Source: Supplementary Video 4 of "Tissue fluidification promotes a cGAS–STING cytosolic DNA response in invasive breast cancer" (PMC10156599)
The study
The authors use cultured human breast epithelial cells grown as dense, confluent monolayers, with or without extra RAB5A (a small G protein that regulates endosome biogenesis, switched on with doxycycline), and test how RAB5A affects the mechanics and state of the cells and their nuclei.

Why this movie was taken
It is the raw material for measuring single-cell shape over time. MCF10A cells stably express EGFP-E-cadherin, which marks cell-cell borders. Left panel: control; right panel: RAB5A-expressing cells. The E-cadherin and phase contrast channels were merged; the paper does not say which is shown blue and which green, so this is unsure. Coloured outlines are annotation, not fluorescence: randomly chosen cells were segmented semi-automatically, with boundaries drawn by hand at some time points and interpolated between; each colour is a random identity label. Stated timing is one picture every 5 min over 24 h, but the file has 432 frames, so the real time per frame is unsure; no clock is printed. Scale bar 20 µm.

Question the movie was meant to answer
How do the outlines of individual cells in a confluent monolayer change over time, and does this differ between control and RAB5A-expressing cells?

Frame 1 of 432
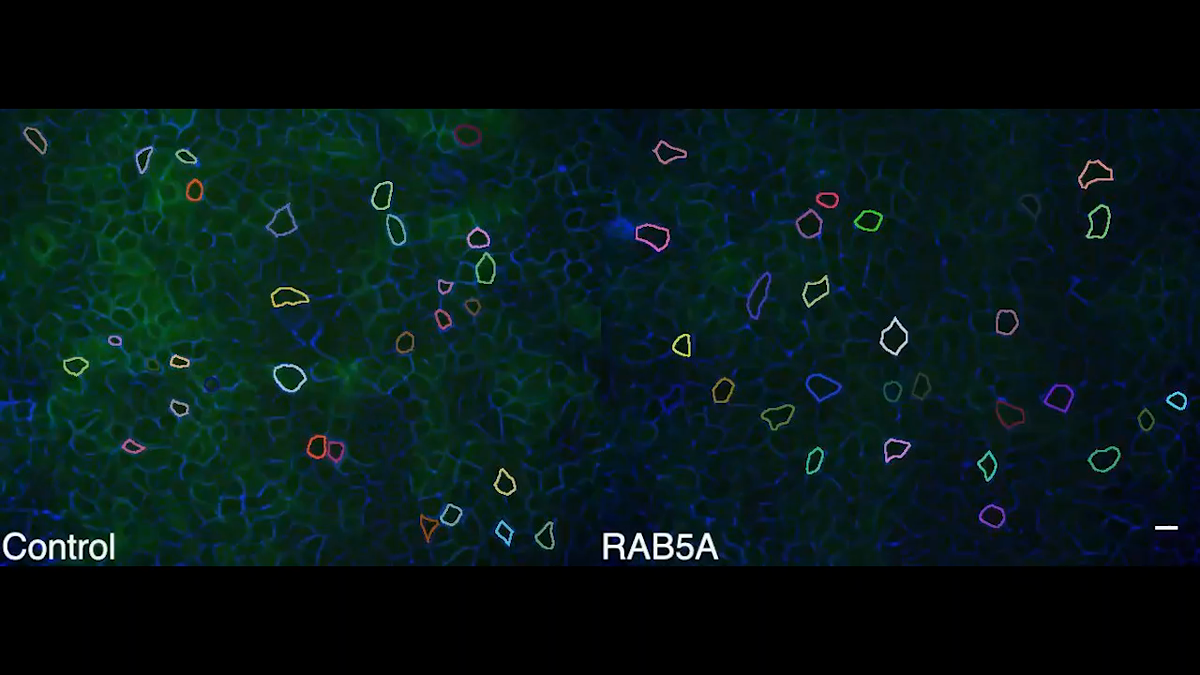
Both monolayers are confluent epithelial sheets in which each MCF10A cell is hemmed in by its neighbours. E-cadherin joins adjacent cells, with its cytoplasmic tail linked through catenins to cortical actomyosin, so a cell's outline reflects a balance between adhesion, cortical tension, and pulling or crowding by neighbours. The borders form a nearly continuous polygonal mesh in both conditions, most likely the EGFP-E-cadherin signal, though the channel assignment is uncertain. Brighter spots where several cells meet may be E-cadherin-rich vertices or simply overlapping membranes.

In other work, dense MCF10A sheets jam: cells jiggle but seldom change neighbours. Raising RAB5A expands early endosomes, speeds E-cadherin and receptor trafficking, and restores collective, flowing motion. The comparison here asks whether that also makes individual cells deform more over time.

At this moment shapes already vary on both sides. Control cells include compact polygons and a few stretched or pointed ones; the RAB5A sheet has rounded polygons beside a markedly elongated cell and some with angular, indented outlines. Cell size differs within each sheet too. One frame cannot tell whether these shapes are held or transient, and the few sampled cells do not establish a difference between conditions.

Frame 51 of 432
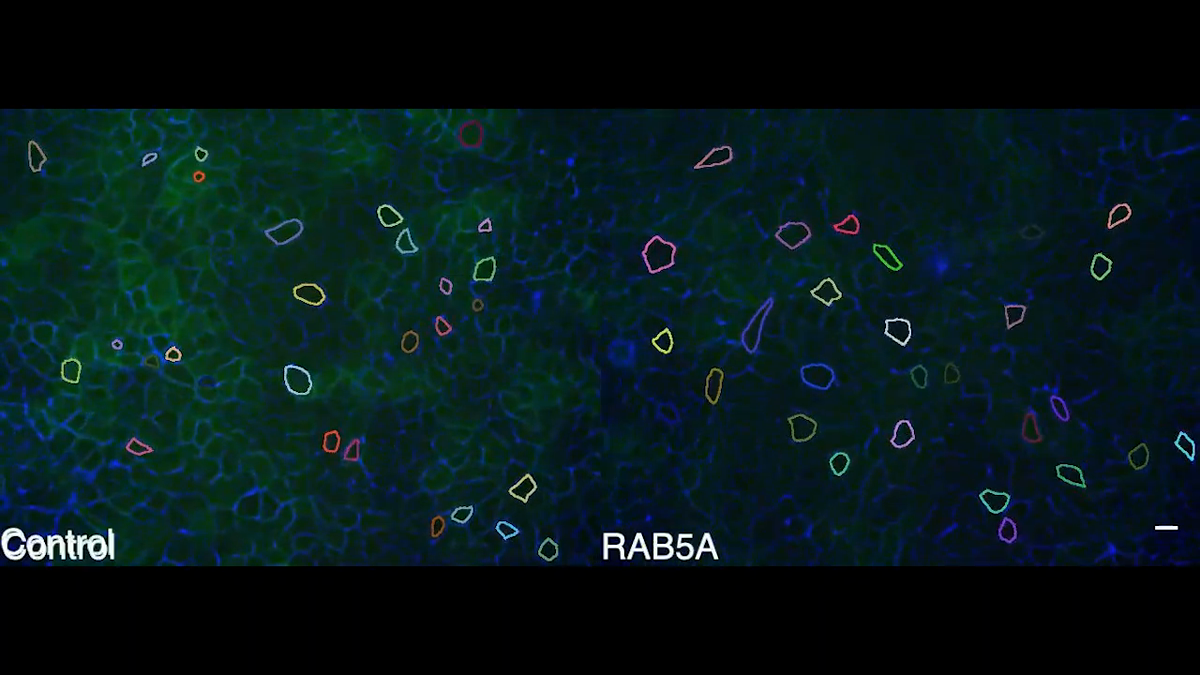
The RAB5A monolayer is flowing as a sheet, while control cells mostly settle. RAB5A cells on the far side all move down by about one and a half cell widths, upper inner cells move toward them, and cells near the middle hardly translate or shift back. This is neither drift of the whole field nor random shuffling, but a regional stream that adhering cells probably pass to one another.

Deformation accompanies it. One cell goes from an indented crescent to a broad polygon, then to a thin wedge, and another stretches from round to elongated. Such reversals suggest that fluctuating neighbour forces, not steady growth, are setting these shapes, although hand-drawn, interpolated outlines limit fine timing. Two nearly touching RAB5A cells are now about a cell width apart, consistent with junction remodelling and neighbour exchange, whereas an abutting control pair stays close. Faster E-cadherin turnover and stronger protrusive traction could explain this, but neither is measured here.

The contrast is not absolute: one long RAB5A cell stays elongated. A few control cells shift by up to about a cell width, a stretched one rounds, and several others shrink to about half their outlined area, perhaps through crowding or the start of extrusion.

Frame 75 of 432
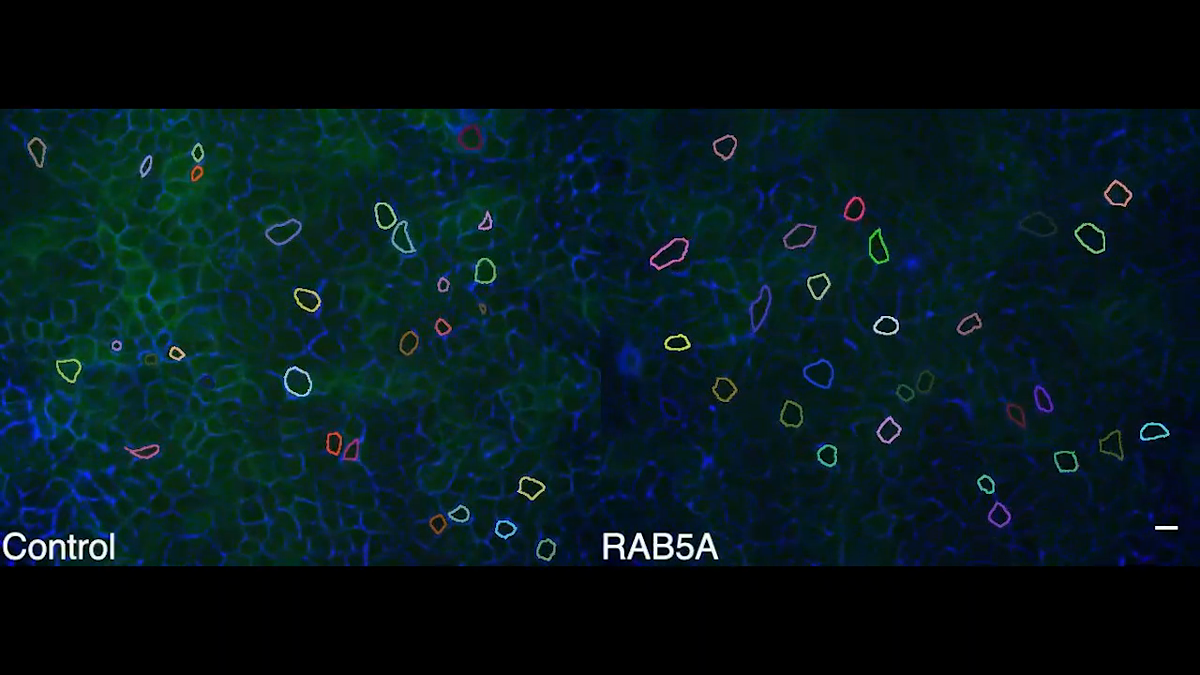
The RAB5A stream reverses. Cells on the far side that had just moved down now stream inward and slightly upward, several by about a cell width or more, while those nearest the inner edge move gently toward them, so the local flow converges. A turn this complete within roughly an hour suggests that the cells are still bound together but that their shared pulling direction has changed.

The cells keep swapping one shape for another as they go. A broad pentagonal cell stretches into a spindle, an upright long cell rounds up, and another turns its long axis from upright to lateral as it moves about a cell length. Two cells shrink to a fraction of their area, then partly re-expand, which argues against extrusion. They are probably squeezed by neighbours or constricted by their own actomyosin, redistributing volume into height, though overlap or segmentation error could exaggerate it. Two far-side cells close a cell-width gap, consistent with continued junction remodelling.

Control cells deform largely in place: one flattens into a crescent and another narrows. The smallest persist and one enlarges, so the extrusion suggested earlier is not seen. Caged cells can evidently change shape without travelling.

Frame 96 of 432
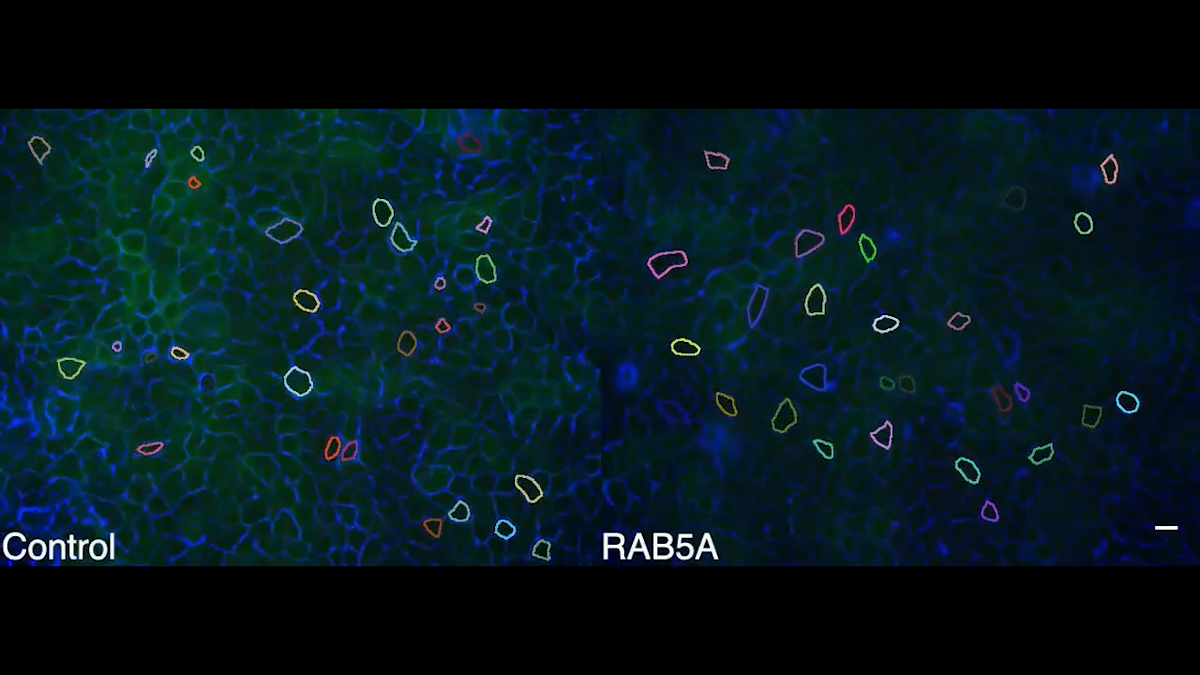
The RAB5A monolayer now shows a graded local flow. Sampled cells near its right side travel furthest, the lower ones by well over a cell width, and mostly inward and toward the upper edge. A neighbouring pair nearer the middle shifts less, and central cells barely move. This keeps support for the earlier converging flow and suggests that motion is passed between adhering cells and dissipates with distance.

A slowing stream should compress cells along its path. Two laterally stretched cells there become rounder, another narrows upright, and a more central cell lengthens upright, all compatible with this, although local contraction could do the same. A small cell lower in the sheet enlarges and elongates, so crowding is not uniform and area changes remain reversible.

Control cells mostly hold position with smaller adjustments: one retracts a thin tip, and a small cell thins, rounds and separates slightly from its neighbour. That separation shows caging is strong but incomplete.

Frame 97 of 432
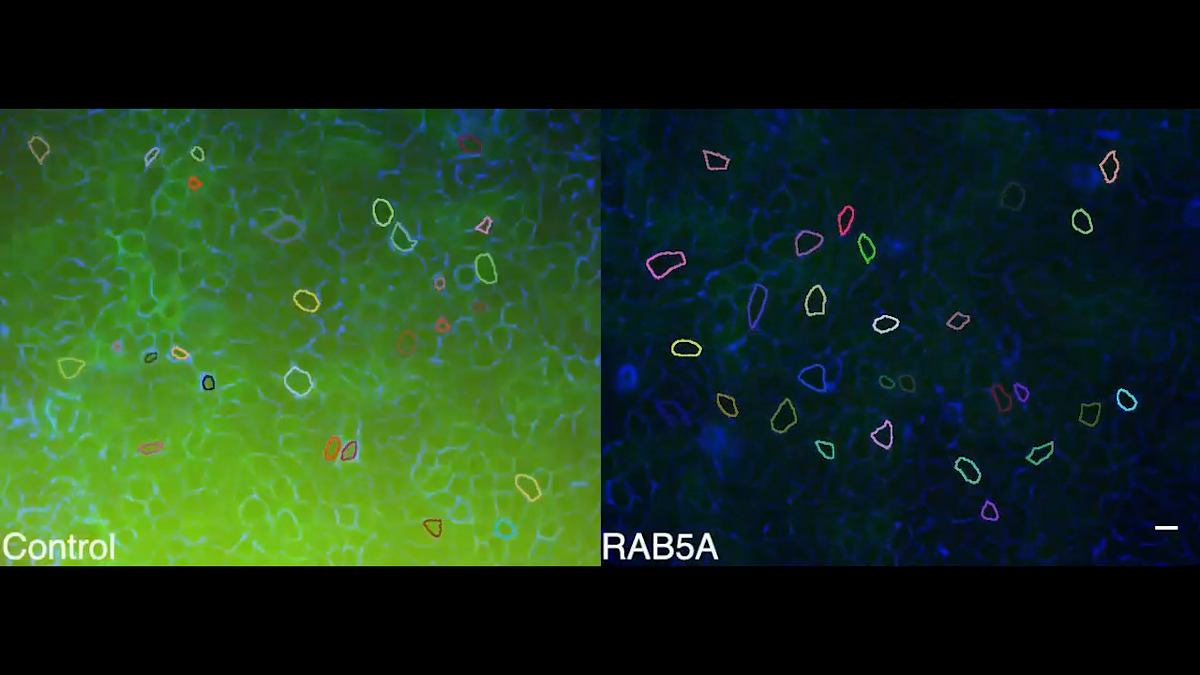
Neither monolayer visibly reorganised over this single interval. The control cells keep their places, outlines and junctional mesh, and the RAB5A cells shift by only a small fraction of a cell width, too little to extend or revise the flow described earlier.

The sudden diffuse brightening of the control sheet is almost certainly a change in illumination or exposure, because it forms a smooth gradient across many cells and their borders alike. A real rise in E-cadherin would need synthesis and delivery to junctions, so it should build up over many minutes to hours and concentrate at cell contacts. Here the border network is unchanged beneath the glow. A broad, smooth background would fit transmitted light, which weakly favours phase contrast for this channel and E-cadherin for the border-rich one, though stray light in fluorescence remains possible.

The few control outlines that become hard to see are probably masked by the glow, so they are not evidence of extrusion or death.

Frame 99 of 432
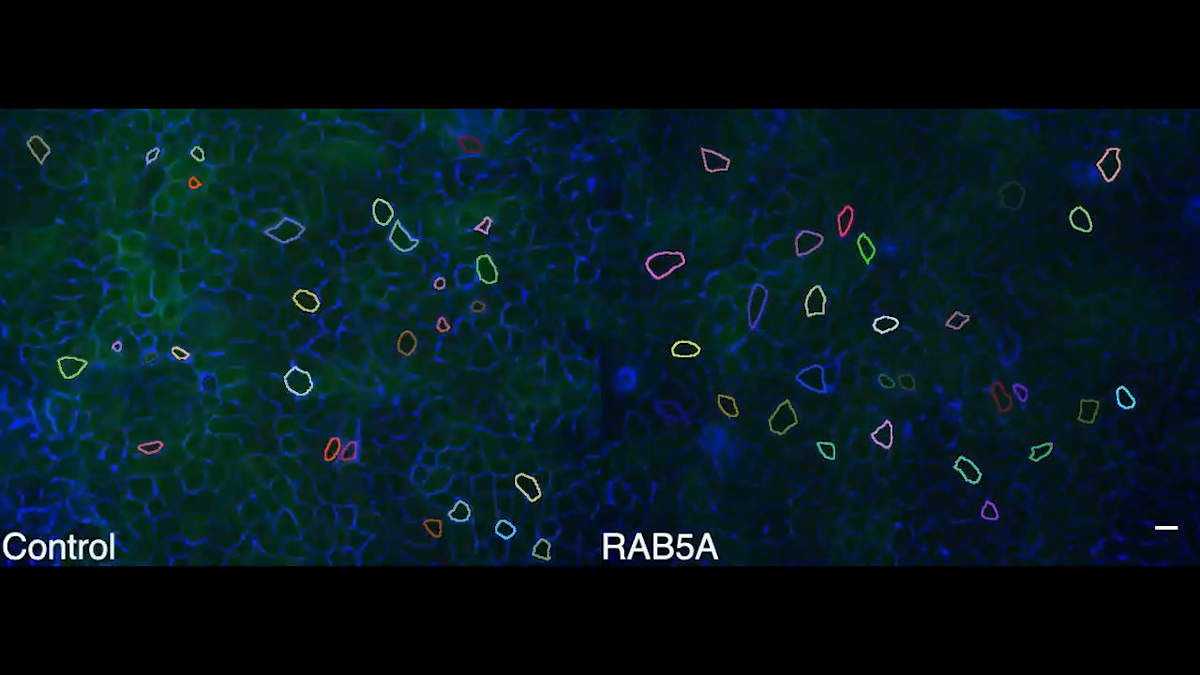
Neither monolayer reorganised appreciably over these two intervals. The control sheet's diffuse glow vanished in a single step, leaving the same cells, in nearly the same places, joined by the same border network. It was also confined to one acquisition, since the two glowing frames show the same control picture. E-cadherin could not plausibly be made, spread across the sheet and cleared between successive pictures without disturbing the junctions, so this supports the earlier reading of an illumination or exposure change. The control cells whose outlines had been lost in the glow, including two near the lower edge, are traceable again, which supports masking rather than extrusion or death.

The RAB5A cells on the far side make only slight shifts and shape adjustments, for instance one near the upper edge that broadens a little. These changes are close to the precision of hand-drawn, interpolated outlines, so they neither strengthen nor weaken the case for converging flow. Fluid motion in this sheet evidently becomes clear only over many frames, as small displacements accumulate.

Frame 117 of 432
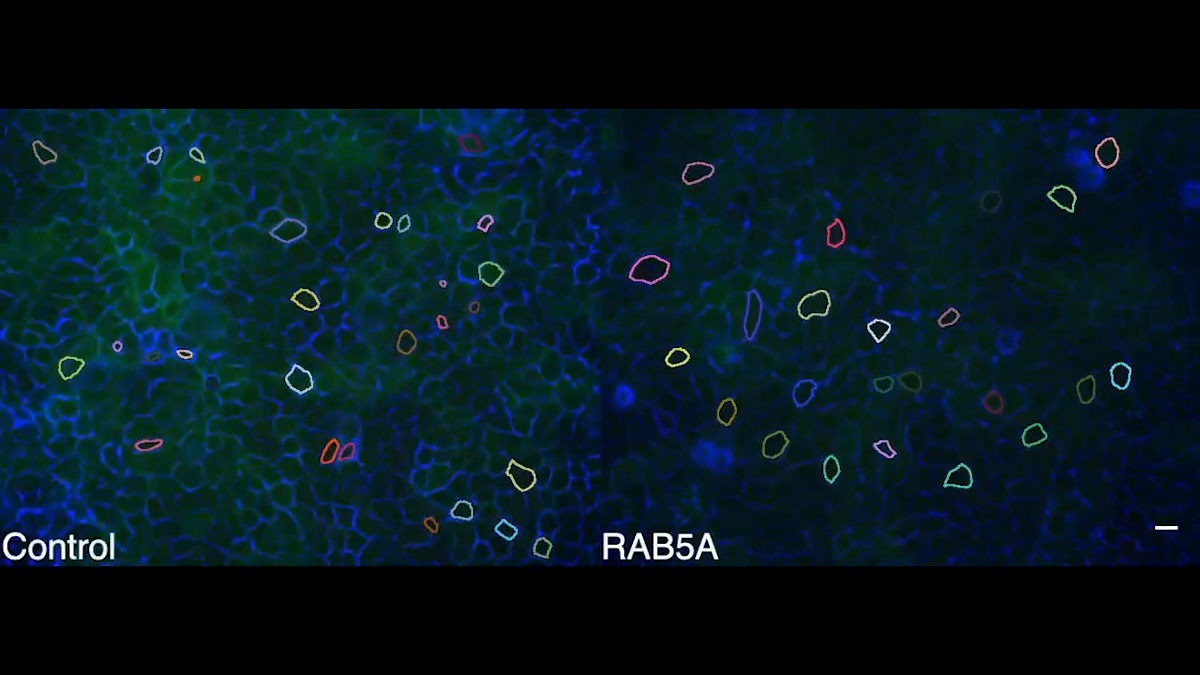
The RAB5A flow now curves. Cells at the far side of the sheet move toward the upper edge and those near the top slide inward. Sampled cells in the middle and opposite half drift away from them and downward, some by about a cell width. This revises the earlier converging flow: neighbours may now be turning together, as adhesion coordinates their traction, but too few cells are sampled to establish a vortex.

Shapes change along this path. One upper cell is drawn out into a wedge, then becomes compact again, as expected for transient stretching, while a triangular central cell loses its corners and rounds. Two RAB5A cells shrink and then lose their outlines, consistent with extrusion or narrowing below neighbours, although ended tracking remains possible. Two others lose their outlines without shrinking first, which says nothing about their fate.

Control cells remain caged yet not static. Two small ones shrink almost to dots, reviving but not proving extrusion. A pointed cell seems to retract into a small oval, but the junctional borders that had bounded it stay in place for several pictures after its outline pulls away, so the rapid retraction is probably a tracing error rather than a contraction.

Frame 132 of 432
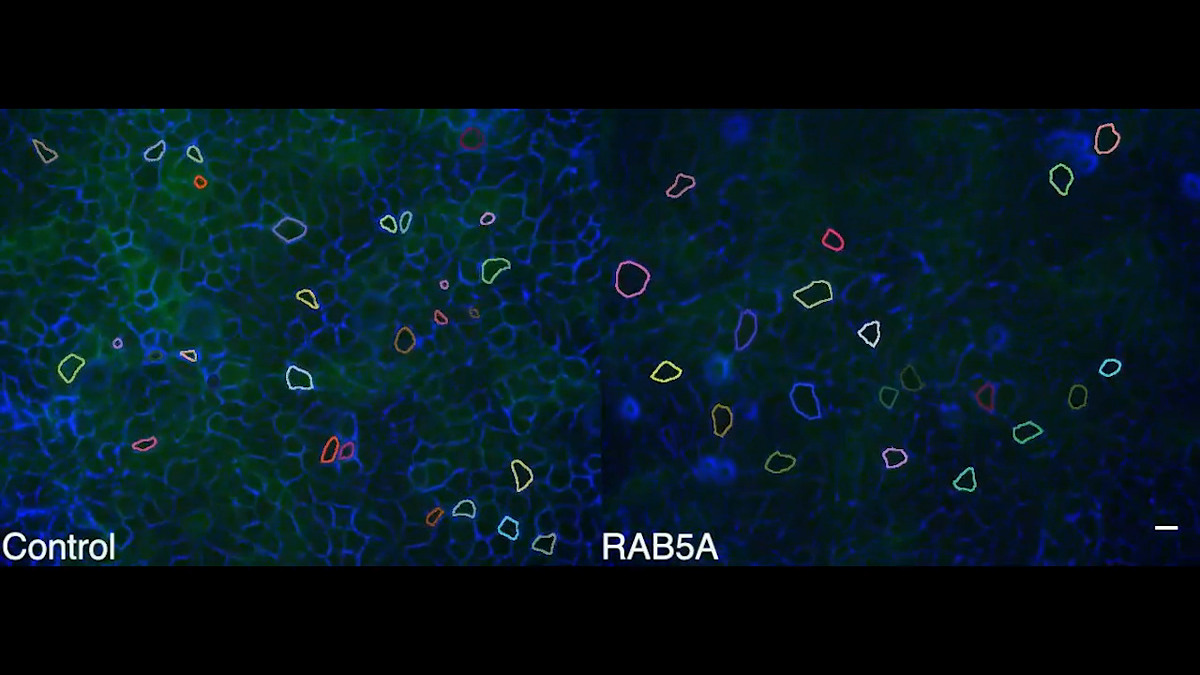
The RAB5A sheet keeps turning, which modestly strengthens the earlier idea of coordinated rotation. Cells at the far upper side move toward the upper edge, those on the opposite side drift outward and down, several lower cells edge back the other way, and central cells barely translate. Most travel less than a cell width, and a few neighbours deviate, so this remains a loose swirl at best.

Low translation does not mean low deformation. One central RAB5A cell steadily enlarges to nearly twice its area and a lower one opens from a sliver into a polygon, while a long cell shortens and widens. Another is drawn into a thin spindle before its outline disappears. Shear between neighbours moving differently probably drives such stretching, with cell height absorbing area changes; the lost outline does not establish extrusion.

Control cells stay caged and change little: one pointed cell lengthens slightly and a formerly shrunken one recovers much of its area. One near-dot re-expands, weakening the extrusion reading; the other stays tiny. In the last picture several control outlines abruptly narrow or dent together while the borders beneath them do not change, so that step comes from tracing and is no evidence that the cells contracted.

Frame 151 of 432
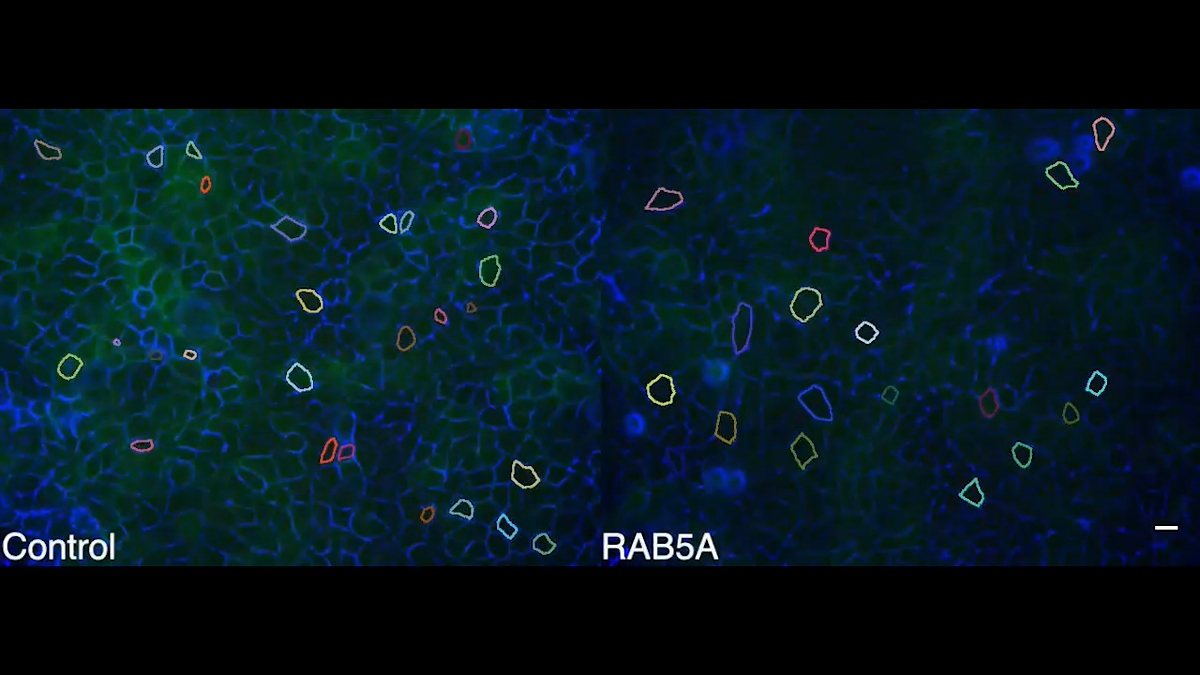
The RAB5A flow changes direction, so the sustained swirl suggested earlier loses support. Three cells in the far middle and lower sheet now move downward, one also inward, while the uppermost cells barely shift; on the opposite side most cells still drift down. Fluctuating local traction passed through junctions fits this better than stable rotation.

RAB5A cell shape is equally unsettled. A laterally stretched central cell rounds and broadens, and a lower one turns upright as it moves about a cell width against the prevailing drift. Another pinches to a sliver, then re-expands, consistent with brief compression or contraction whose volume is taken up in height. Three outlines end: one beside the field edge probably left view, and the other two have unknown fates.

Control cells stay caged and change slowly. The outlines that had abruptly narrowed or dented return to their earlier shapes in the very next picture over the same borders, confirming a tracing error rather than a contraction that relaxed. What real change there is stays small: one cell enlarges by about a third and the re-expanded near-dot keeps growing. One tiny cell shrinks further and loses its outline, compatible with extrusion or a tracking limit, while another remains near-dot.

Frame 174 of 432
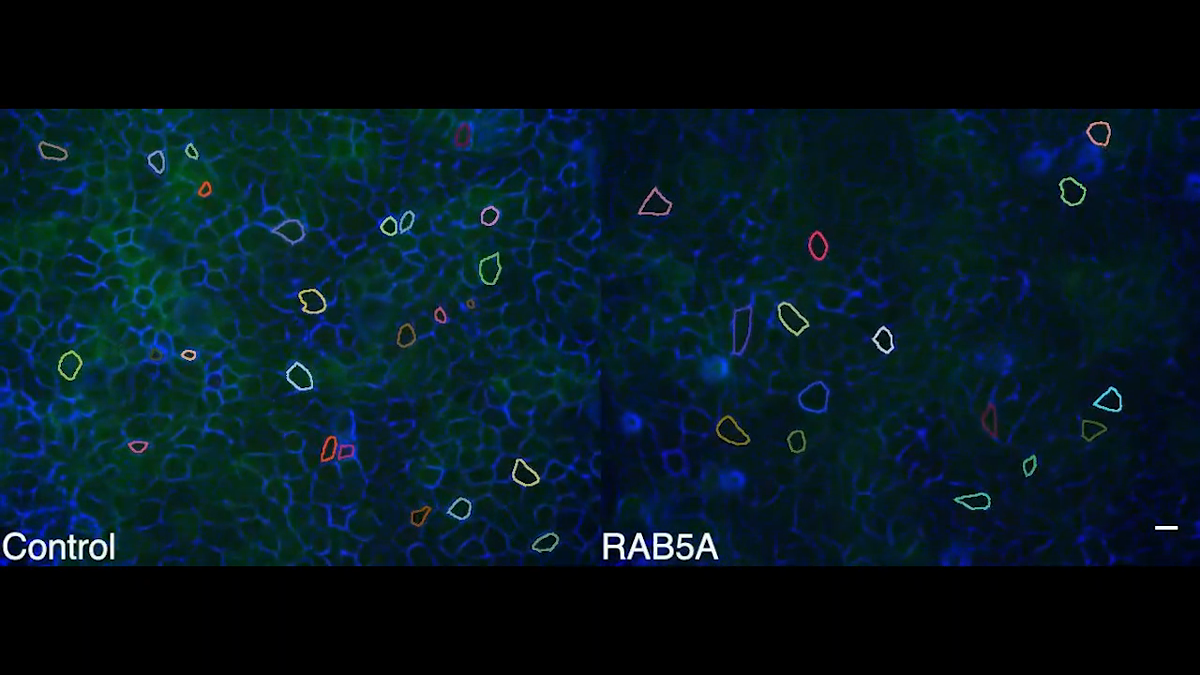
The RAB5A sheet still changes direction. Downward drift at the far side now includes an uppermost cell, and several lower cells there move outward rather than inward, which again fits shifting traction over stable rotation. Two central cells move apart by roughly a cell width, one stretching from round to narrow along a diagonal. The cells between them have probably rearranged or spread, though those exchanges are not traced.

RAB5A shapes keep reversing: one cell pinches to a sliver and reopens laterally, another widens from upright to lateral, and a stretched upper cell rounds. The long cell beside them holds its shape, so fluidity does not erase every elongation. Two outlines end without prior collapse, leaving fates unknown.

Control cells remain caged, with modest indenting and narrowing, and the smallest near-dot loses its outline, compatible with extrusion or a tracking limit. One control cell very probably divides. An unsampled round cell tightens into a smaller ring, fills with bright signal as it rounds out of focus, becomes a two-lobed body within a few pictures, and resolves into two halves with a new straight, bright border between them that persists to the end of the interval. A detached cell passing overhead would not leave a border behind, so cytokinesis and a new daughter-daughter junction fit better. Caging evidently does not stop the sheet from dividing.

